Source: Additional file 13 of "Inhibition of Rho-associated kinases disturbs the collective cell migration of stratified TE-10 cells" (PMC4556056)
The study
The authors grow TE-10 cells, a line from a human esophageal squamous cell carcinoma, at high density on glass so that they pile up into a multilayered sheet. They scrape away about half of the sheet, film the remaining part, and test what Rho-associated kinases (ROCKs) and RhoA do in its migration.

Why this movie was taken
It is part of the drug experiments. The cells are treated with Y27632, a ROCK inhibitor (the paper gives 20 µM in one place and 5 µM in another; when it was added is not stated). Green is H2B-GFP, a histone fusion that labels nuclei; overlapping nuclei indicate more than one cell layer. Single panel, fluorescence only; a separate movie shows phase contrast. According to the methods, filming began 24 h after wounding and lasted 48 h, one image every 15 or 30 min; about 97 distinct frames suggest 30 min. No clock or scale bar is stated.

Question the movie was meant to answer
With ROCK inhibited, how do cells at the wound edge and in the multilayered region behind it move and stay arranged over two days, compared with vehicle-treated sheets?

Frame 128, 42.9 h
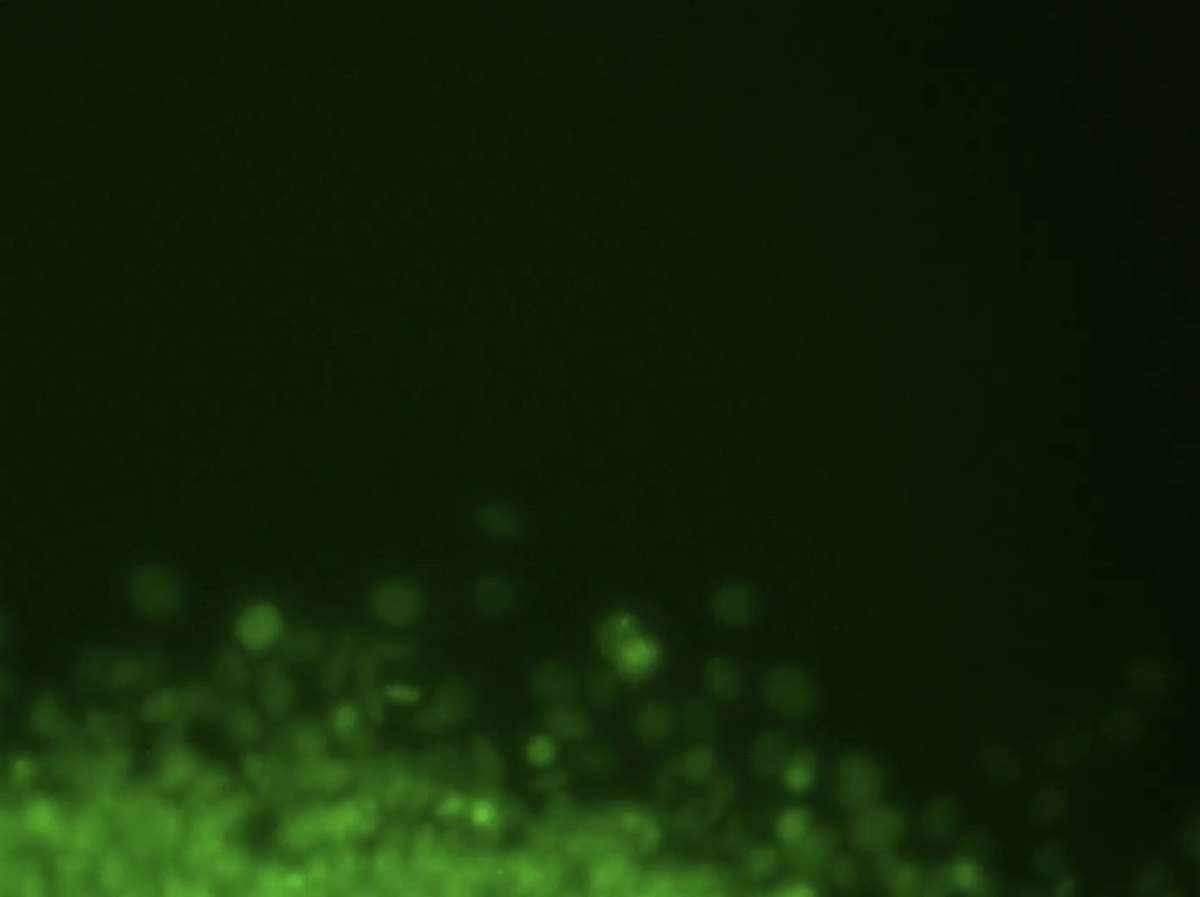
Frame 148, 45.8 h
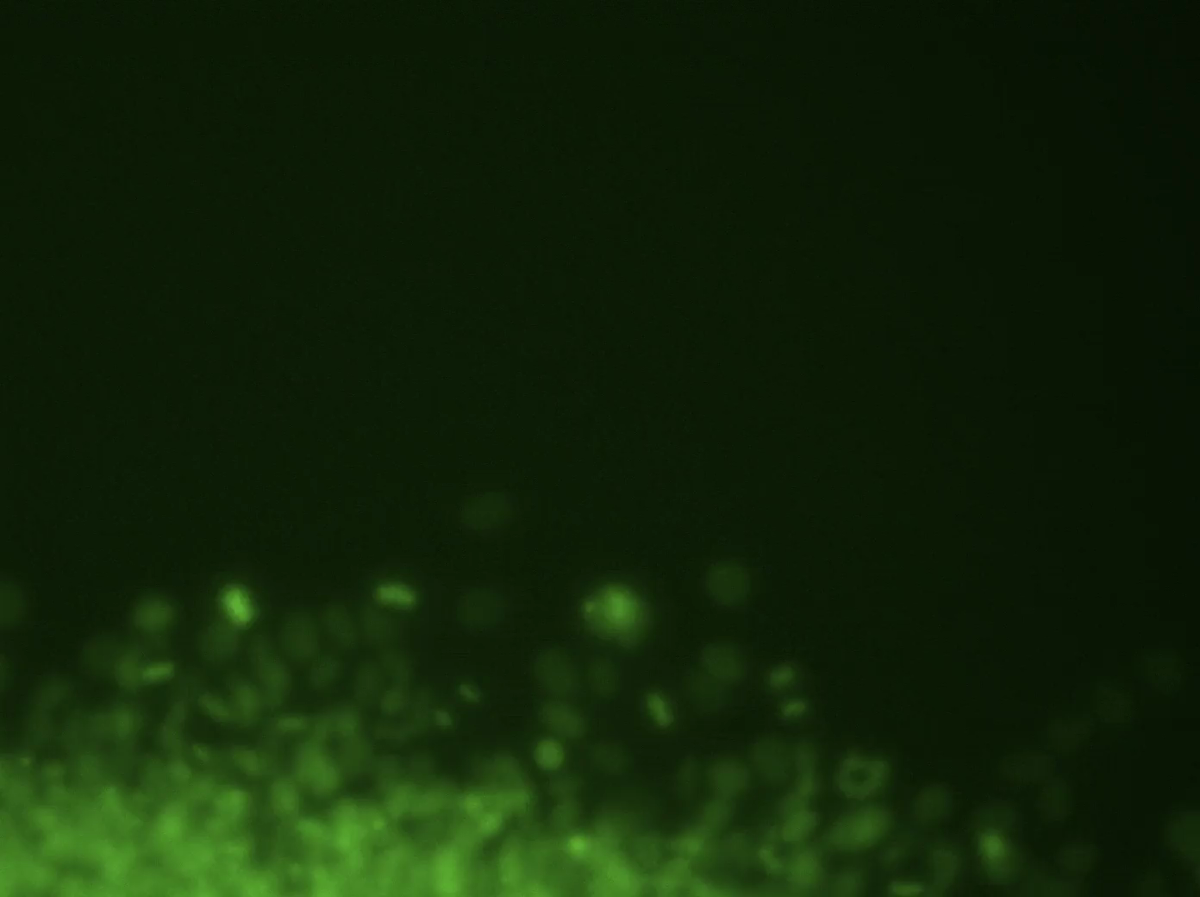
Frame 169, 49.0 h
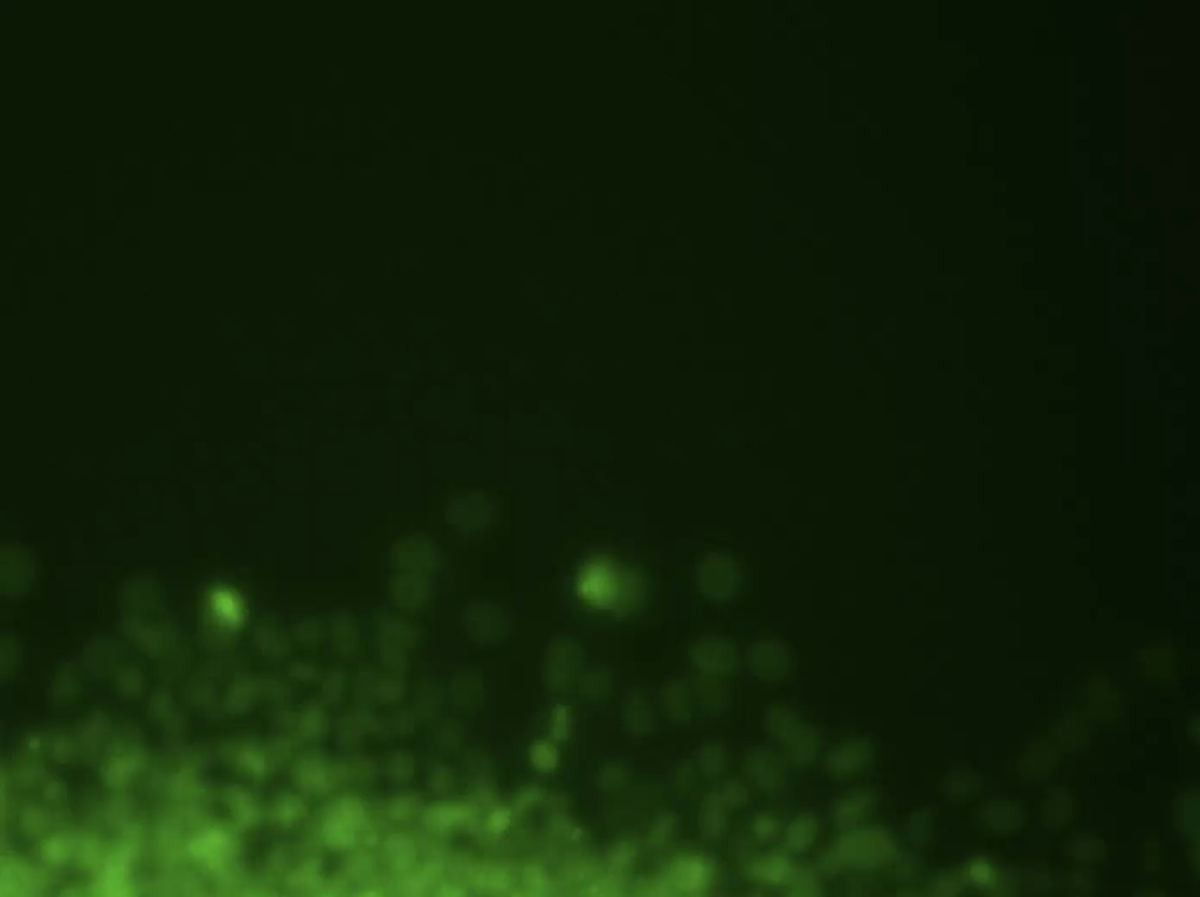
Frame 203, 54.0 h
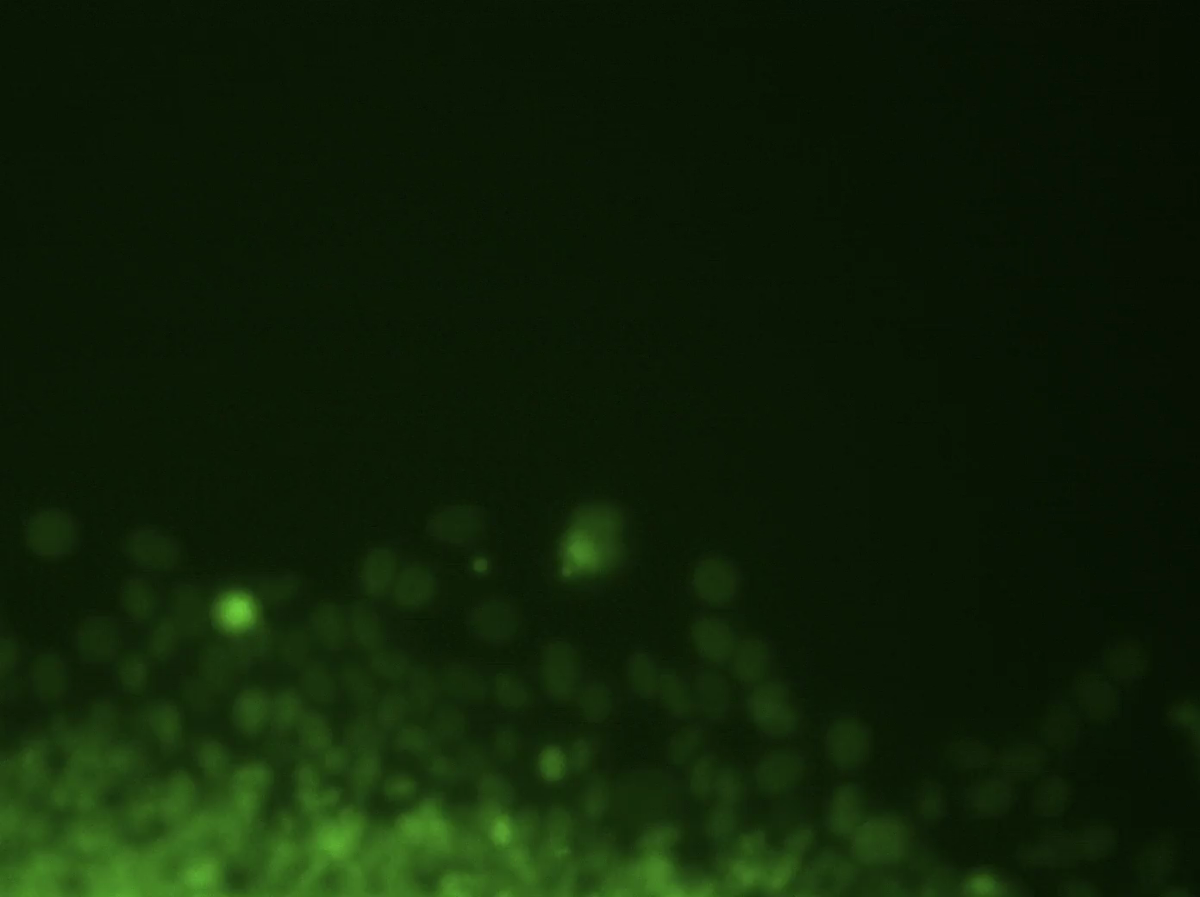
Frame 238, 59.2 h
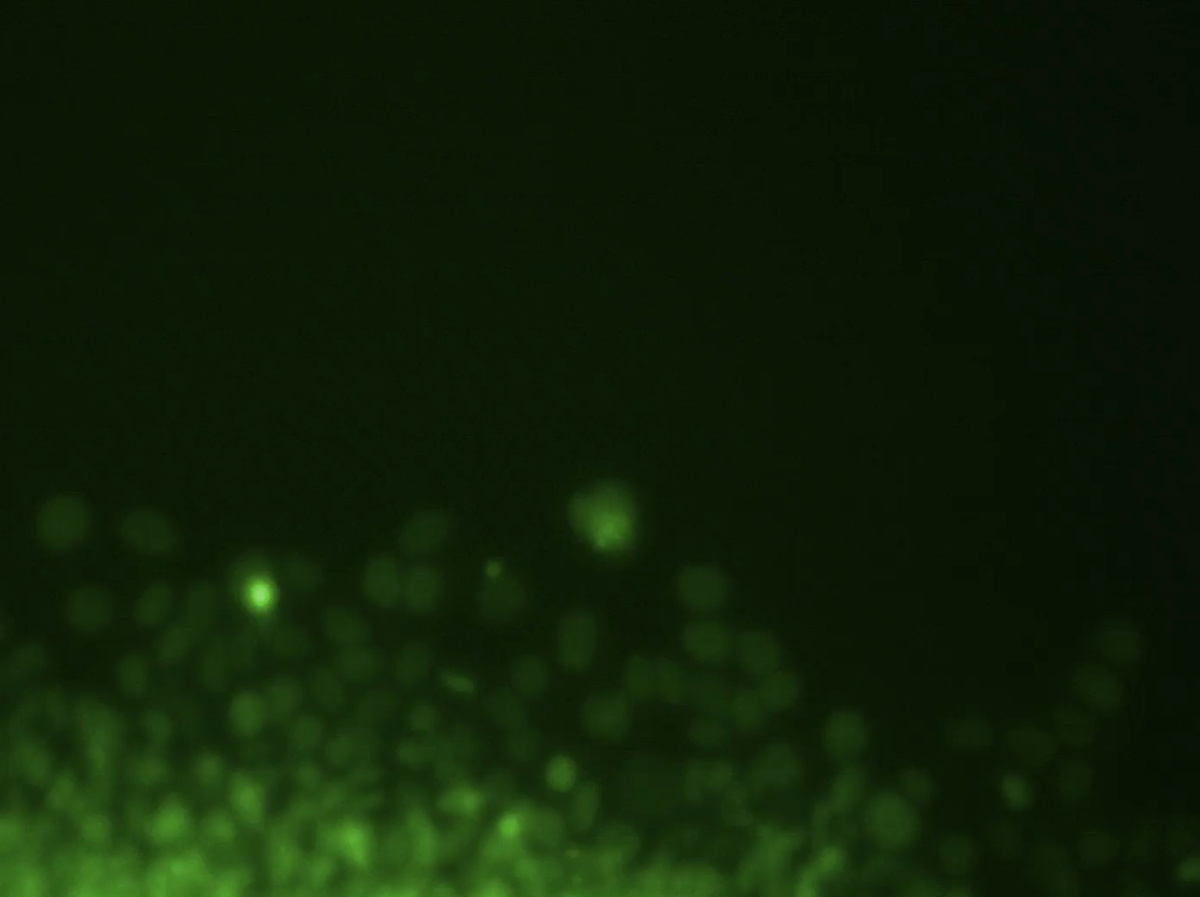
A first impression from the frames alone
Two sister edge cells part, behave differently for about 30 h, then apparently re-enter mitosis together. Seen: the foremost cell segregates its chromatin near 42.1 h. One dim daughter stays at the front and the other lies behind it. Following both through the sheets, the front daughter slides along the margin by roughly two to three nuclear diameters with little net advance. The rear daughter stays near its birthplace, with a small apoptotic body beside it for hours. At 72.0 h the two metaphase plates at the edge lie where these two tracks end. Both were still round at 71.3 h according to the notes. Known: sister cells often have correlated cycle lengths. Inference: the two plates are these sisters, which gives a cycle of about 30 h under Y27632. Inherited timing would then have outweighed different neighbours, motility and exposure to debris. This also offers a lineage explanation, besides a shared wound or crowding cue, for clustered mitoses. The earlier notes did not make this link.

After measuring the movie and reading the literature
Two sister cells divide again in step
In one movie, the two daughters of one cell at the edge of a drug-treated cancer cell sheet took different paths for about 30 hours, yet both entered their next division between the same two images, as sister cells often do.

The test that the larger claim needs, many sister pairs against equally distant non-sisters, cannot be run in these 48 h films. What can be shown is one event.

The first reader suspected that two dividing cells in the last image were sisters born 30 h earlier. They are. The foremost cell of the Y27632-treated sheet divides at the 37th of 96 distinct images. I followed both daughters through all 60 distinct images to the end, by eye and with a simple tracker, and each track ends on one of the two plates. The weakest point is a few jumps of about 20 px in the tracked front daughter, beside a brighter pair. The matching phase-contrast movie shows the mother splitting and, at the end, both sisters flat in one image and rounded in the next.

The daughters behaved differently. The rear one ended 24 px from its birthplace, near an apoptotic body. The front one moved about 139 px, mostly along the margin, rather farther than first described. They finished 169 px apart. Both were in interphase in the second-last image and in metaphase in the last, about 29.8 h after birth.

Shared age is not enough to explain this. Three other edge pairs born up to about 3 h earlier could be followed to the end, and none of their six daughters had divided again. About four other divisions began in the front zone over the last 35 intervals, none of them in the last one. Ordinary sister similarity is the simplest account. It is long established: sister cycle times correlate at 0.73 in a colon cancer line, and sisters are alike in many cell types.

Several results speak against reading more into it. This is one pair of the four followed, noticed because it coincided, at the last image of a film that cannot show longer cycles. The other three pairs had not redivided, so they say nothing about sister synchrony. Divisions also come close together where sisterhood is not shown: three right-edge neighbours at i30-i34 in this movie, and three adjacent edge nuclei in the HA1077 movie within about 1.5 h. In four other nuclear movies no pair could be followed through two generations. Inheritance as the cause, its weight against neighbours or debris, and any drug effect remain untested.

The paper notes mitosis at the edge and counts divisions for siRNA groups, but gives no lineage timing. The event is real and well documented, and it is a single new example of a known rule.

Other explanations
(1) Chance, or a local cue acting on neighbours (about 20%). For: close-together divisions occur where sisterhood is not shown. Three neighbouring right-edge cells of this movie separate at i30, i33 and i34. In HA1077 three adjacent edge nuclei, with no birth noticed in the images tracked, separate within ~1.5 h (i84-i87). Plates also cluster in deeper rows at i78-i88. Against: the two sisters are 169 px apart at the end and no other front nucleus, including those nearer to either, condensed with them. 
(2) Track swap (about 5%). For: weak front links at f274-281, and a third nucleus passing the rear sister at f257-288. Against: both stay visibly separate in every distinct image, and phase contrast agrees at both ends. 
(3) Artefact such as repeated frames, debris or display change (<2%). Against: bar-shaped plates, an ordinary final image change (1.36), and independent phase images of both cells rounding. 
(4) Drug-induced synchrony (untested, low). Against: 6 of 6 near-age daughters followed under the same drug had not redivided.

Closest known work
Nearest: PMC6299096 (opened by passage). Colon cancer line; sister intermitotic times correlate at 0.73 in 80 pairs, mother-daughter about 0, and unrelated cells at similar distances are less alike in fate. Same: sister concordance not explained by proximity. Differs: large sample, other line, no wound edge, no ROCK inhibitor. 
PMC7018508 (opened by passage): states that many cell types show similar cycle lengths in sisters, and simulates how a limited observation time biases such correlations, which applies here. 
PMC6303304 (not opened; abstract): sister correlations in micro-trenches. 
PMC10508688 (not opened; abstract): Y-27632 increases S, G2 and M progression in keratinocytes. 
What is left as new: one example in TE-10 at a wound edge under Y27632.

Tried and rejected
Track swap: none found. Display or repeated-frame cause at the end: rejected by phase contrast. Near-age neighbours also entering mitosis: 0 of 6 daughters in 3 followed pairs. A fourth near-age pair (right edge, i33) was not counted because its lower member is lost in the crowd, and mitoses at about (950,800) at i70-76 lie near it; I attribute them to other nuclei, but not with certainty. 
Control MOESM5 ends with two condensing edge nuclei that looked like a repeat; one condensed ~2 h earlier and no shared birth was seen, so it was not counted. Two adjacent plates there separate together at i67 but cannot be traced back. In MOESM7 one large edge cell divides at i55-56 while its visible neighbour does not. A formal chance probability was not given: the background rate is rough and ignores cell age.

